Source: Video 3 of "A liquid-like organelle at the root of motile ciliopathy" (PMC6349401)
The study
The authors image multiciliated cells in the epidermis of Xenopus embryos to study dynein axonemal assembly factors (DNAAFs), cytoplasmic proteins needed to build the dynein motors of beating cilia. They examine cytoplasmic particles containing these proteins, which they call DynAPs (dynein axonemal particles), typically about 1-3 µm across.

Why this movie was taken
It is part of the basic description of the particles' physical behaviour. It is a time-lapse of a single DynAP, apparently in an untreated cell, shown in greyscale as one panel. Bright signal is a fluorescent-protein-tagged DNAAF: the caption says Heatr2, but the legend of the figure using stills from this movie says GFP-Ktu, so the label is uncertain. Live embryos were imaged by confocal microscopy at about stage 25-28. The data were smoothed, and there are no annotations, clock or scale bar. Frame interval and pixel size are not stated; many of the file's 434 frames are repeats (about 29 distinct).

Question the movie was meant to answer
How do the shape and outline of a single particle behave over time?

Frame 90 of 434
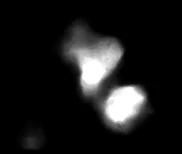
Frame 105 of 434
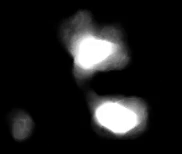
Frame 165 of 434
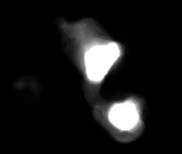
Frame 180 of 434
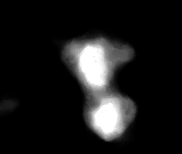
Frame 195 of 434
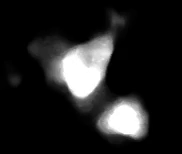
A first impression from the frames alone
A three-armed layout persists in one half while its arms brighten and dim separately. Seen: at 90 this half has a tip toward its partner and two dim arms diverging on the far side. Two far-side lobes or arms remain recognisable at 105, 120 and 144. At 156 similar arms are saturated; at 165 only one is bright; at 180 both are blunt and dim; at 195 one is a strong projection and the other a dim lobe. The notes treat this as repeated free deformation, but the basic layout survives several time points while signal within it changes. 144 to 156 is the clearest step: dim arms become bright with little change in layout. Inference: a fluid drop should not keep re-making the same arms. A persistent scaffold, a gel-like body with three thick regions, stable attachments at the arm tips, or a cavity moulded by neighbouring organelles could all hold the layout while DNAAF redistributes. Tilting of a fixed three-armed body through the optical section is the main simpler explanation, and it would weaken the liquid reading.

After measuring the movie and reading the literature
Particle half keeps its three-cornered shape for minutes
In one movie of one protein particle in a ciliated frog cell, after it pulls into two, one half keeps a similar three-cornered outline for about four minutes while its corners brighten and dim; what holds the shape was not tested.

What could not be tested comes first. The files hold one time-lapse of one particle, in one saturated channel. There is no marker for neighbouring organelles, no dynein channel and no depth information, so the cause of the shape is open. The two other movies are not time-lapses.

DynAPs are cytoplasmic bodies where dynein motors are thought to be prepared for cilia. Video 3 shows one splitting and rejoining, which the paper offers as liquid behaviour. The first reader noticed that one half keeps a three-armed layout while its arms brighten and dim.

The layout is seen. The file holds 29 distinct images, 38.9 s apart by Figure 4A's stamps. From frame 90 to 210 the upper half has three tips in 9 of 9 images at low thresholds, 8 of 9 at a middle one and 6 of 8 at a high one. For the first four minutes its free arms vary by 14-16 degrees. Any body with a bridge tends to have two far corners, so I mirrored its outlines about the line to its partner: matching falls from 0.41 to -0.31, and the true handedness ranks first of 256.

Several results narrow this. The arms drift, and without correcting for rotation the match fades within about three minutes. Later the same half is no longer handed. The compact half and the merged body also keep their outlines in part, while the pre-fission body does not clearly do so. The persistence is neither permanent nor special to this half.

The brightness claim is weaker. Arm means vary without correlation, though arm sums lean towards rising together (n=9, neither significant). At the step singled out, 144 to 156, both arms and the core brighten together while the outline shrinks 13%. That resembles refocusing or compaction, but clipping prevents a proper sum.

None of this contradicts a liquid, which can stay non-round if held or slow to relax. I infer, at about 45%, slow relaxation plus moulding by surroundings and shifting focus. Figure 2 has a DynAP curved along a dark compartment, but others lie apart from one, and I did not count them. Ktu recovers within seconds, so the shape outlasts the labelled protein's stay. Dyneins are largely immobile, so an internal scaffold remains possible. Rigid tilt alone fits poorly.

The nearest opened paper shows irregular, viscoelastic stress granules. What is left as new is one example in a DynAP. Fast unsaturated stacks with dynein and organelle markers would decide the cause.

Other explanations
1. Tilt or focus of a rigid three-armed body alone, 10%. For: whole-half brightening at 144-156. Against: dimmer arms are not shorter (n=9, weak power); the shape changes by f225 and the halves merge into one rounded body by f405-420, so it is not rigid for long.
2. Gel-like or dynein-rich scaffold with DNAAF redistributing over it, 20%. For: mobile fraction Dnai2 17%, Ktu 77%; dyneins occupy sub-regions of DynAPs (PMC7785291). Against: bleached Ktu recovers within seconds by eye in Fig. 4D, so uneven signal in images 38.9 s apart would need lasting differences in binding or thickness; dynein not imaged.
3. Active pulling or tip attachment (ER, microtubules), 10%. For: ER tubules mark P-body and stress granule division sites (PMC10088059); a fragment lies beyond the right tip at f195. Against: upper-left tip SD 16.9 px in the image, 10.9 in the body frame; right tip 9.2 and 9.5, neutral.
4. Processing artefact, 5% for the layout. Three tips hold at thresholds 20-60 apart from f210 at 60; image autocorrelation at lag 1 is 0.78 against 0.96 for a synthetic 3-image mean, so heavy time averaging is not present; mild averaging is not excluded. Clipping exaggerates bright/dim contrast.
5. Something else or chance, 10%: one half, one episode.

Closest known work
Nearest: PMC10191439 (opened in passages): stress granules have an irregular, non-spherical base shape and are viscoelastic. Same kind: a non-round condensate shape that lasts. Differs: another organelle, flicker analysis of thousands of granules. Left as new: a persistent three-cornered outline in one DynAP half for about 4 min after fission.
PMC6349401 (source, opened): same movie; irregular foci, fission and fusion; no shape persistence.
PMC7785291 (opened in passages): dynein sub-regions in DynAPs; no match for irregular, vacuole, fission, morphology or scaffold.
PMC10088059 (opened in passages): ER contacts at condensate division; no three-armed shape.
PMC10203268 (opened in passages): condensates wet membranes and take new shapes in vitro.
PMC11208920 (opened in passages): LARP6 flux in DynAPs.
PMC5014549 (abstract only): stable core and shell in stress granules.

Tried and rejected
Uniform random arm angles (observed spread 26 deg against 91, p<1/20,000): too lenient, since it ignores continuity and the built-in bridge tip; replaced by mirroring about the partner axis. First splitting routine failed at f195 and f285 on a stray fragment; restricted to the main bodies, f285 dropped. Tilt as sole cause: no positive length-brightness relation, weak power. Tips fixed in the cell: not supported for the upper-left tip, neutral for the right. Heavy time averaging: rejected. Redistribution at constant total: untestable, 14-34% of the half is clipped in the key step. Uniqueness to the three-armed half: not supported.

